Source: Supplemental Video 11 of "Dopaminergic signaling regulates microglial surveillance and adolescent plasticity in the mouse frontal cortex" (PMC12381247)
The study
The authors image microglia, the brain's resident immune cells, through a chronic cranial window over the M2 frontal cortex of awake, head-fixed mice, and test whether and how they respond to dopamine signalling.

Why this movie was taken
It belongs to the drug experiments in adolescent mice. The mouse received the D1 dopamine receptor antagonist SCH23390 (SCH, 1 mg/kg, i.p.) about 15 min before optogenetic stimulation of dopamine axons (473 nm light over the window, one 50 Hz train of 10 pulses per minute for 10 min). Mice are Cx3cr1-GFP x Th-Cre; the axons carry ChR2-tdTomato. A single greyscale panel, apparently the GFP (microglia) channel only; axons are not evident. Two-photon imaging; each frame is a 30 µm maximum-intensity projection, at 10 min intervals, labelled 10 to 80 min, in the period after stimulation. Whether the printed clock counts from the start or the end of stimulation is unsure. Scale bar 20 µm.

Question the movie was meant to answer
With D1 receptors blocked, what do microglial processes do in the period after dopamine-axon stimulation, and does the area they cover change?

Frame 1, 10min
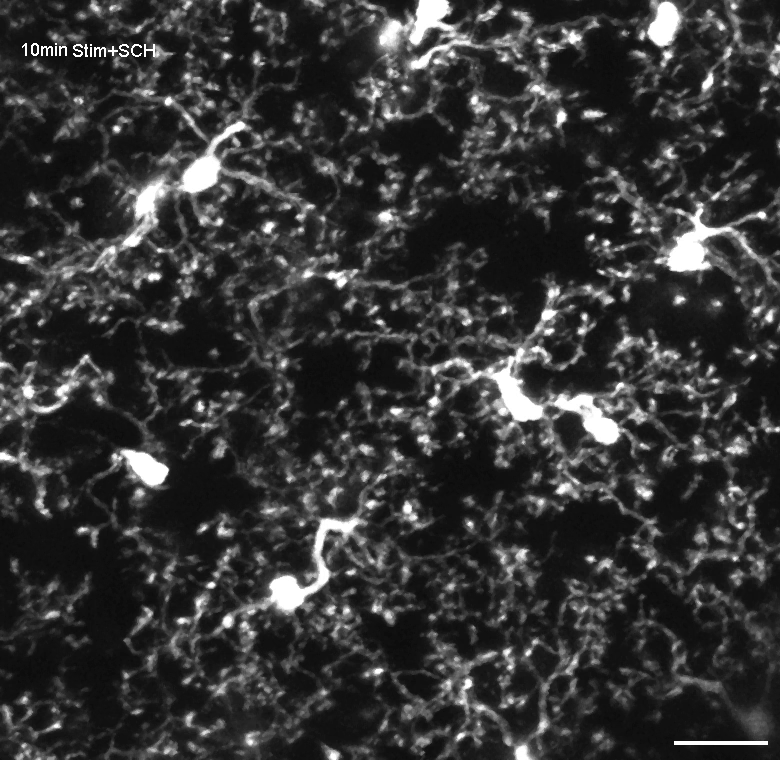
Microglia tile this patch of frontal cortex, each soma holding its place while its branches patrol the surrounding neuropil. In other work, actin-driven extension and retraction remodel the fine tips over minutes. In brain slices this surveillance needs the THIK-1 potassium channel, whereas purines acting on P2Y12 steer branches toward an ATP source but are not needed for routine patrol [PMC5783715]; noradrenaline restrains it through β2 receptors [PMC10925421]. Here the dopamine axons have been driven by light, which should release dopamine in bursts. SCH23390 should block D1-type receptors, which couple to Gs and raise cAMP, whether those receptors sit on microglia or on neurons that signal to them; the drug also has some serotonin-receptor activity. If D1 signalling drives a process response, the drug should blunt it. If that response is a retraction during stimulation, arbors should already be full at this point, with little left to regrow.

At this first time point, the microglia are in a ramified, surveying state: cytoplasmic GFP fills compact somata, a few thick primary branches and a dense mesh of fine, knobbly twigs that interweaves between neighbours. None looks amoeboid, and no processes converge on a focus as they would around an injury. Two somata lie close together near the centre, perhaps recent daughters or simply neighbours overlapping in the projection. The unlabelled gaps probably hold neuronal cell bodies and vessels. With no pre-stimulation frame, this image cannot show whether coverage has already changed; it is the reference for what follows.

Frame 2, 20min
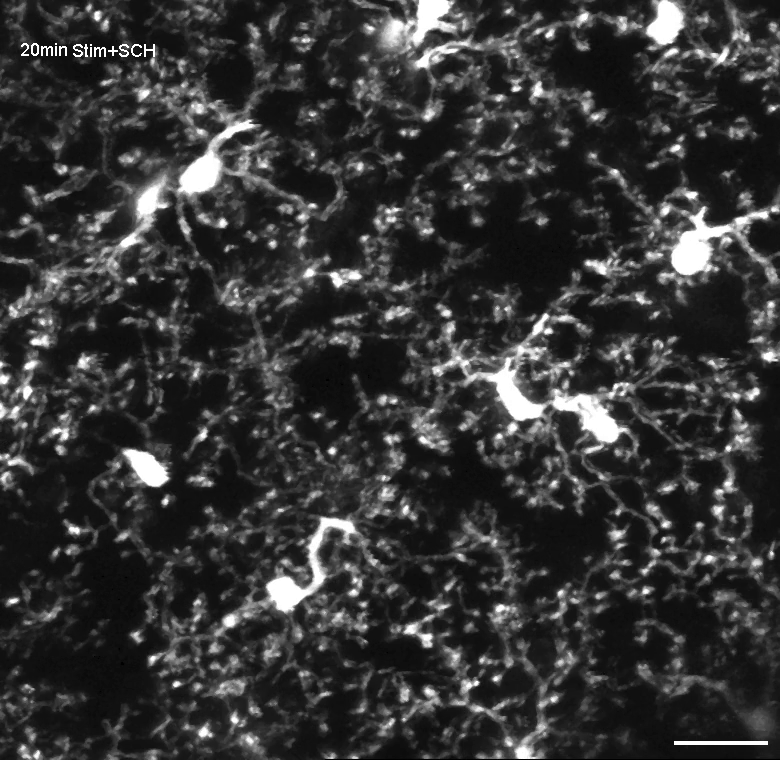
The microglia keep surveying while their D1 receptors should be blocked: over ten minutes they rebuild much of the fine arbor while the somata and most thick primary branches stay put. Only about 45% of the process area lies where it did at 10 min, against about 23% expected by chance. Around the central pair, the cell nearer the upper-right neighbour loses some of its curled, knobbly twigs and now shows longer, straighter thin branches. Twigs also appear in the space between this pair and that neighbour, whose soma now bears a short fringe underneath. Elsewhere branches disappear, including a bright curved process at the left edge, though it may have shifted out of the imaged depth.

These gains and losses have no shared direction. That fits ordinary actin-driven tip turnover, which continues even though D1 receptors should be blocked. Whether the tissue gained or lost coverage overall cannot be judged, because the two frames have almost the same brightness distribution, as if scaled to match, and that would hide a net change. Nor can one interval separate a small trend from routine remodelling, or from brain movement in an awake mouse.

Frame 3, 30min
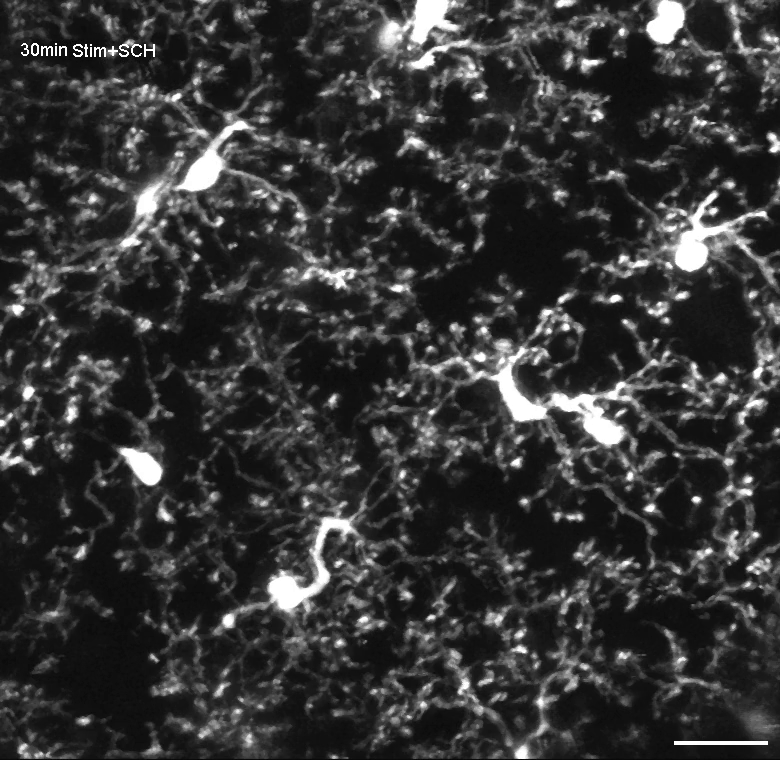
The microglia are still turning over their fine twigs while keeping their somata and main branches, so surveillance runs on under the drug. The upper-right neighbour makes the clearest single change: the stub above its soma roughly doubles, to about 8 µm, so even a fairly thick branch can lengthen within ten minutes, unless a tilt or depth shift has exposed more of it. The same cell has lost the fringe under its soma, leaving a smooth outline, so the fringe lasted about one interval and the gap beneath it is now largely empty. The right-hand cell of the central pair keeps its fan of thin branches, with a few twigs reaching up to the edge of that gap. The left-hand cell now holds a looped branch above its soma, while knobbly twigs below the pair thin out and the long process there remains.

Gains occur elsewhere too: fine branches now fan from the thick process of the upper-left pair. Stable trunks with short-lived twigs probably let each cell resample its own territory without moving. The lower-left neuropil looks somewhat emptier. Gains and losses are local, and with brightness matched between frames no tissue-wide growth or withdrawal can be read. Small depth shifts could mimic some of these changes.

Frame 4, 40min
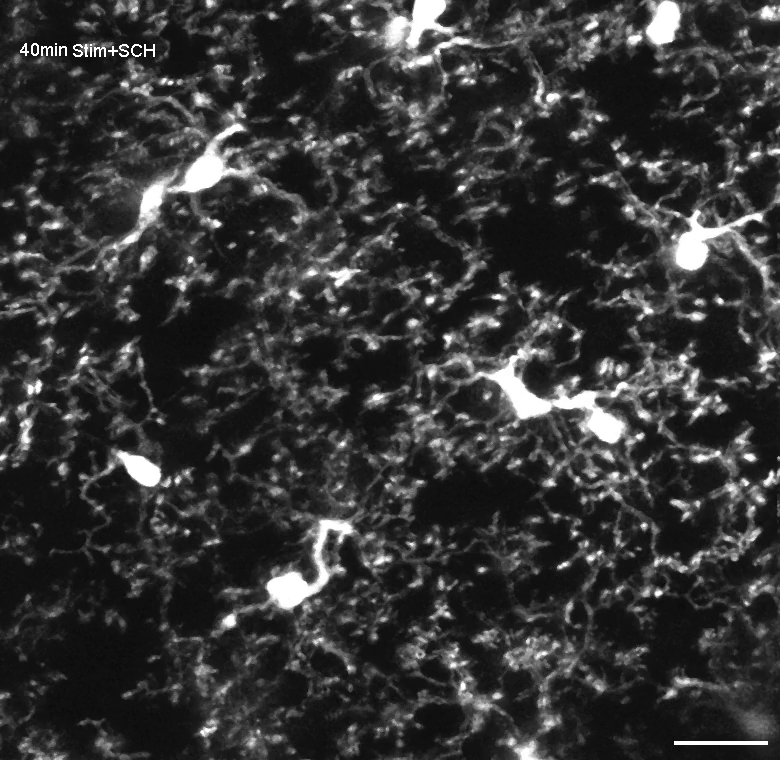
The microglia are still exchanging fine branches around fixed somata, and a fairly thick branch can shorten as fast as it grew. The upper-right neighbour shortens its upward branch to a stub, while thin twigs now arch above its soma and others occupy part of the formerly emptier gap beneath it. The right-hand cell of the central pair loses much of its long, straight fan, leaving shorter, knobbly tufts, while its partner shows several thin branches below its soma and keeps the loop above. Such nearby gain and loss suggests that branches are controlled locally, probably by actin assembly and nearby cues, rather than by one signal reaching the whole cell.

The upper-left pair has lost part of its fan, and the lower-left neuropil is sparser, its covered share falling from about 20% to 15%. The gap beneath the upper-right soma gains more than that, so the arbors are being redistributed and not withdrawn in step. Net coverage stays unreadable, because overall brightness is again matched to the earlier frames. Many twigs are smeared along one slant, probably by brain movement, so their finest shapes and apparent thickness are less reliable here.

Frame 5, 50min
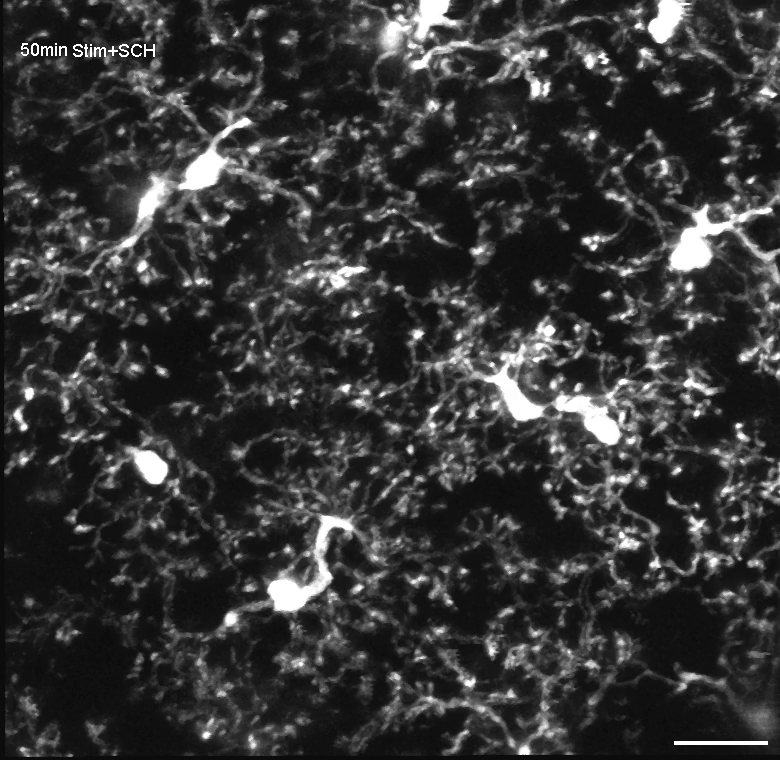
The microglia keep redistributing fine branches around fixed somata, now with a clear gain on one cell: in the lower centre, a spray of thin twigs radiates from the tip of the hooked primary process, where few were distinct ten minutes earlier. The trunk itself hardly changes, so this probably reflects local branching or extension at its end rather than whole-cell growth. The upper-right neighbour loses the arch above its soma but sends twigs sideways toward the dark gap, one ending in a bulbous cluster; swollen tips are common on surveying microglia.

The left-hand cell loses its tapered upper process and looks rounder, while long branches near the bottom edge become visible. Sharper imaging and a small depth shift could explain part of both changes. Gains and losses still look mixed, so under the drug there is continued motility, with no shared direction of growth or withdrawal; the matched brightness leaves net coverage open.

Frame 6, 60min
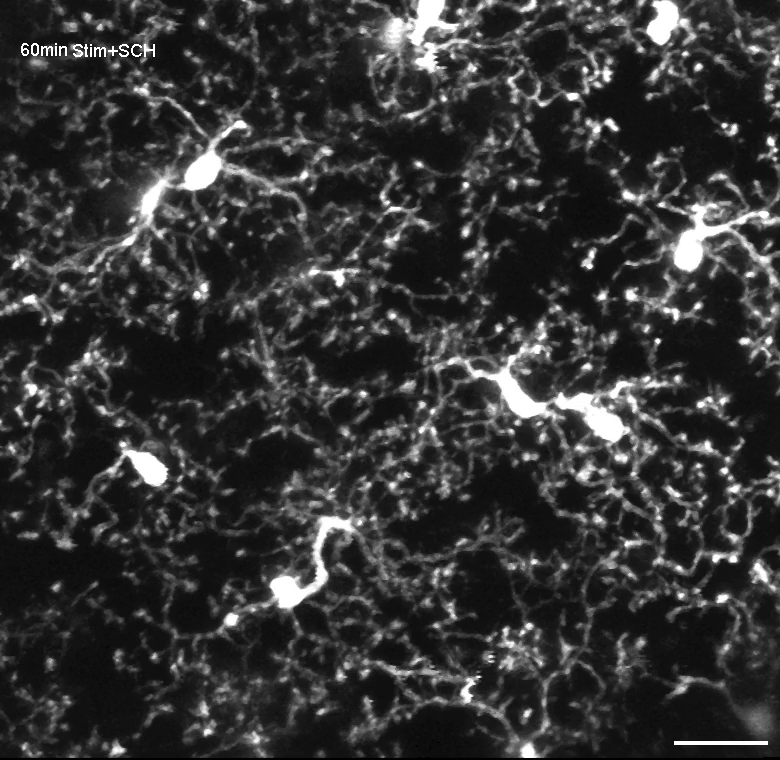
The microglia keep remodelling around fixed somata, and this interval shows how briefly some branches persist. The spray at the tip of the lower-centre cell's hooked process has thinned, while the hook itself is unchanged. The left-hand cell again has a tapered upper process leading into a thin branch, so its loss at 50 min was transient or a depth effect, not lasting rounding.

In the central pair, the left-hand cell now shows a longer curved branch reaching away from its partner, while the loop above its soma is much less distinct. The upper-right neighbour gains a short curved branch above its main process. Its swollen cluster stays near the same spot but no longer visibly joins a twig; the link is probably too thin or out of depth.

The upper-left pair's fan is clearer, and the lower-left neuropil partly refills after two sparse frames. On the far side of the right-hand cell of the central pair, by contrast, the tissue empties, from about 50% covered to 41%. These mixed changes probably reflect locally controlled actin turnover: one patch regains branches while another loses them. Sharper focus makes dark gaps look cleaner here, and with brightness matched between frames these regional exchanges do not add up to a readable net change.

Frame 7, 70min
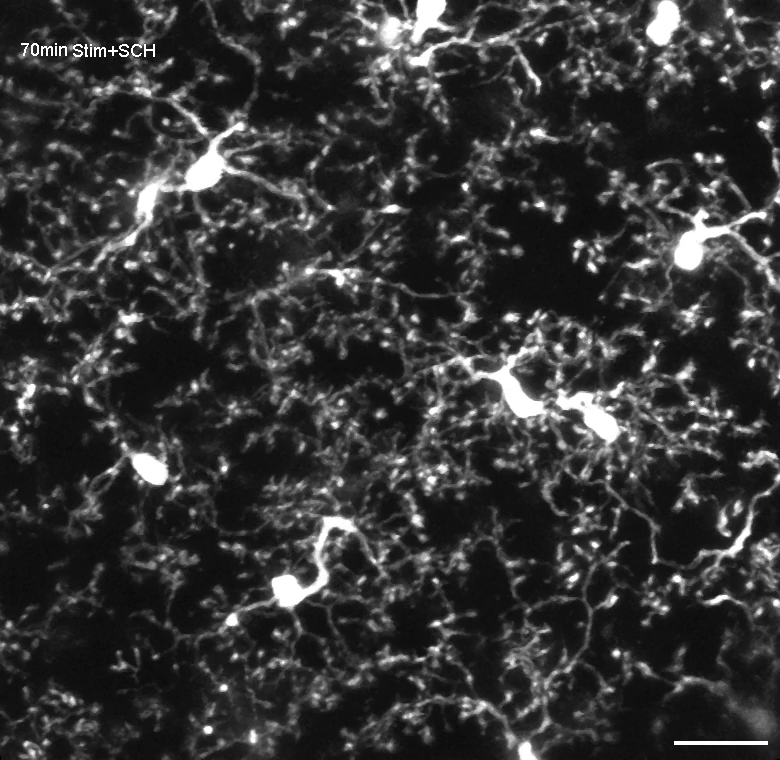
The right-hand cell of the central pair reorganises the outer part of its arbor: the winding, looped mesh below it has largely gone, leaving short knobbly tufts near the soma and one long thin branch. In projection, that branch meets a process entering from the right edge, now thicker and straighter where thin loops lay before. Probably the side twigs retracted while a more stable trunk persisted, although the same change could partly come from a shift in imaged depth. A thick branch newly distinct on the top-edge cell supports some depth change.

The partner keeps a dense fringe of fine twigs, and the lower-centre cell keeps its hook, with a clearer branch descending from its tip. The left-hand cell's upper process fades again, so that change is reversible or depth-dependent.

Gaps open where the right-hand cell's lower mesh was, and slightly more of the field now lies far from any branch, about 20% against 17% ten minutes ago. The far side of the same cell partly refills, so the loss is not general. One interval does not establish a decline, and because brightness is matched between frames a net rise or fall in coverage is not something these images can show.

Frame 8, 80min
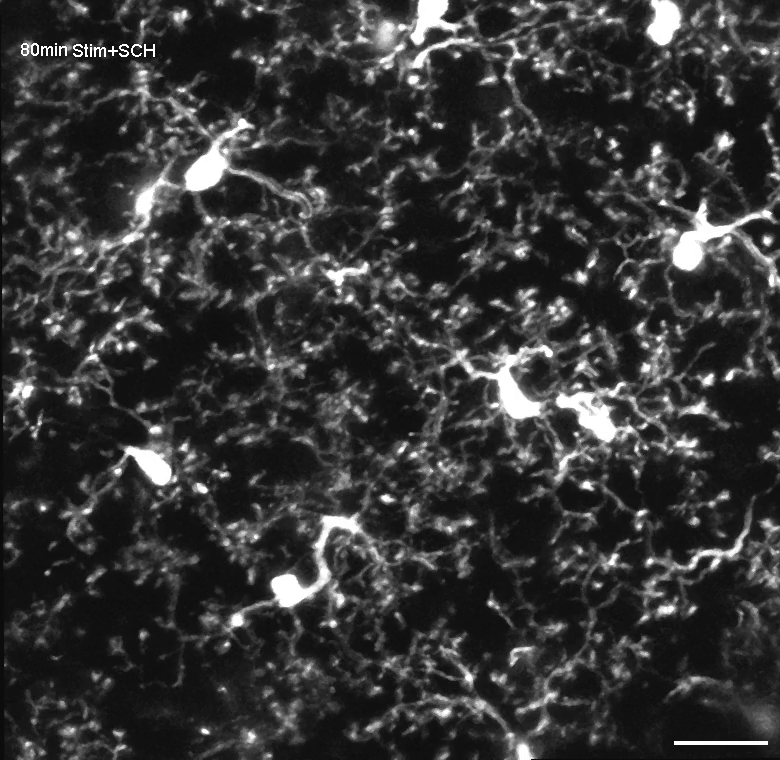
The microglia refill some of the space they left sparse ten minutes ago, so the thinning at 70 min was not the start of a steady withdrawal. Below and beside its soma, the upper-right neighbour now shows curved twigs and a longer descending branch, and knobbly tufts occupy part of the dark gap between it and the central pair. The right-hand cell of that pair meanwhile loses much of its outer fan, opening a gap on its far side. Its long lower branch is only partly traceable, yet the thick process from the right edge persists, so trunks again outlast the twigs around them. The left-hand cell of the pair now carries a thicker curled process above its soma, and a short, stout branch is distinct just below the two cells.

The cell at the left of the field has its tapered upper process back, leading into a thin branch, which again suggests reversal or shifting depth.

Over the series, somata and trunks endured while twigs turned over. That fits D1 blockade sparing basal motility. It does not show that a net response was prevented: matched brightness hides changes in coverage, and the arbors may already have been full at 10 min because an earlier retraction was blocked. Telling these apart needs unscaled area, a pre-stimulation baseline and stimulated mice without the drug.

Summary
Microglia survey cortex with stable trunks bearing short-lived fine branches. In other work this patrol depends on actin and the THIK-1 channel, purines on P2Y12 steer directed extension [PMC5783715], and noradrenaline restrains it [PMC10925421]. Here, after dopamine-axon stimulation with D1 receptors blocked, the cells stayed ramified from 10 to 80 min. Somata and most primary trunks held position, including the lower-centre cell's hooked process, while twigs were largely rebuilt: about 44% of process area coincided from one frame to the next and 32% after 70 min, against 23% by chance. The right-hand cell of the central pair held a fan of thin branches at 20 and 30 min, shortened by 40 min. The upper-right cell's upward branch doubled at 30 min and was a stub again at 40 min. A spray radiated from the hook's tip at 50 min and thinned by 60 min. The lower-left neuropil thinned by 40 min and partly refilled at 60 min. Gains and losses were local and unsynchronised, and no cell became amoeboid. Probably each branch is controlled locally, letting a fixed cell resample its territory. Brain movement and depth shifts inflate some of this turnover.

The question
With D1 receptors blocked, microglial processes kept extending, retracting and rearranging; the 10, 30, 50 and 80 min frames show this best. Whether covered area changed cannot be read here, because all frames share nearly the same brightness distribution, which holds thresholded area steady whatever the cells do. The paper's companion movie of stimulated, undrugged mice, captioned as showing increased surveillance, is equally flat by this measure. The captions describe reduced surveillance during stimulation, increased surveillance after it, and less retraction under SCH. So steady, busy arbors here fit a blocked early retraction with little left to recover, as well as a blocked late growth. In this movie frame-to-frame turnover was at least as high as in the saline, undrugged and unstimulated movies (overlap 41% against 47 to 51%, at equal covered area), but that is one field each, and more brain movement here could account for it. The movie answers partly: motility persists, but it cannot show that the drug prevented a response, and an early change before 10 min would be missed.

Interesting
1. The lower-centre cell keeps a bulb about 3 µm wide on its short process, opposite the hook, within about 1.5 µm of its starting place from 10 to 80 min, while nearby twigs change. It could be a lasting contact, a phagocytic compartment or a varicosity. I am confident that it persists, but not of its function. Synaptic and lysosomal labels, then electron microscopy of the same cell, would test this.

2. A bright branching node between the upper-left and central pairs stays near one place throughout, though its twigs vary. It may be an anchored branch point, perhaps on a vessel or neuron. Persistence is fairly certain, anchoring a guess. Vessel dye, a neuronal label and finer depth sampling would test it.

3. The gap beneath the upper-right cell is largely empty from 10 to 30 min, then carries branches in every frame from 40 min, fewest at 60 min. Microglia may have begun to sample the surface of a neuronal cell body, or the depth may have shifted. Confidence is low to moderate. A neuronal label and motion-corrected volumes every minute would separate these.

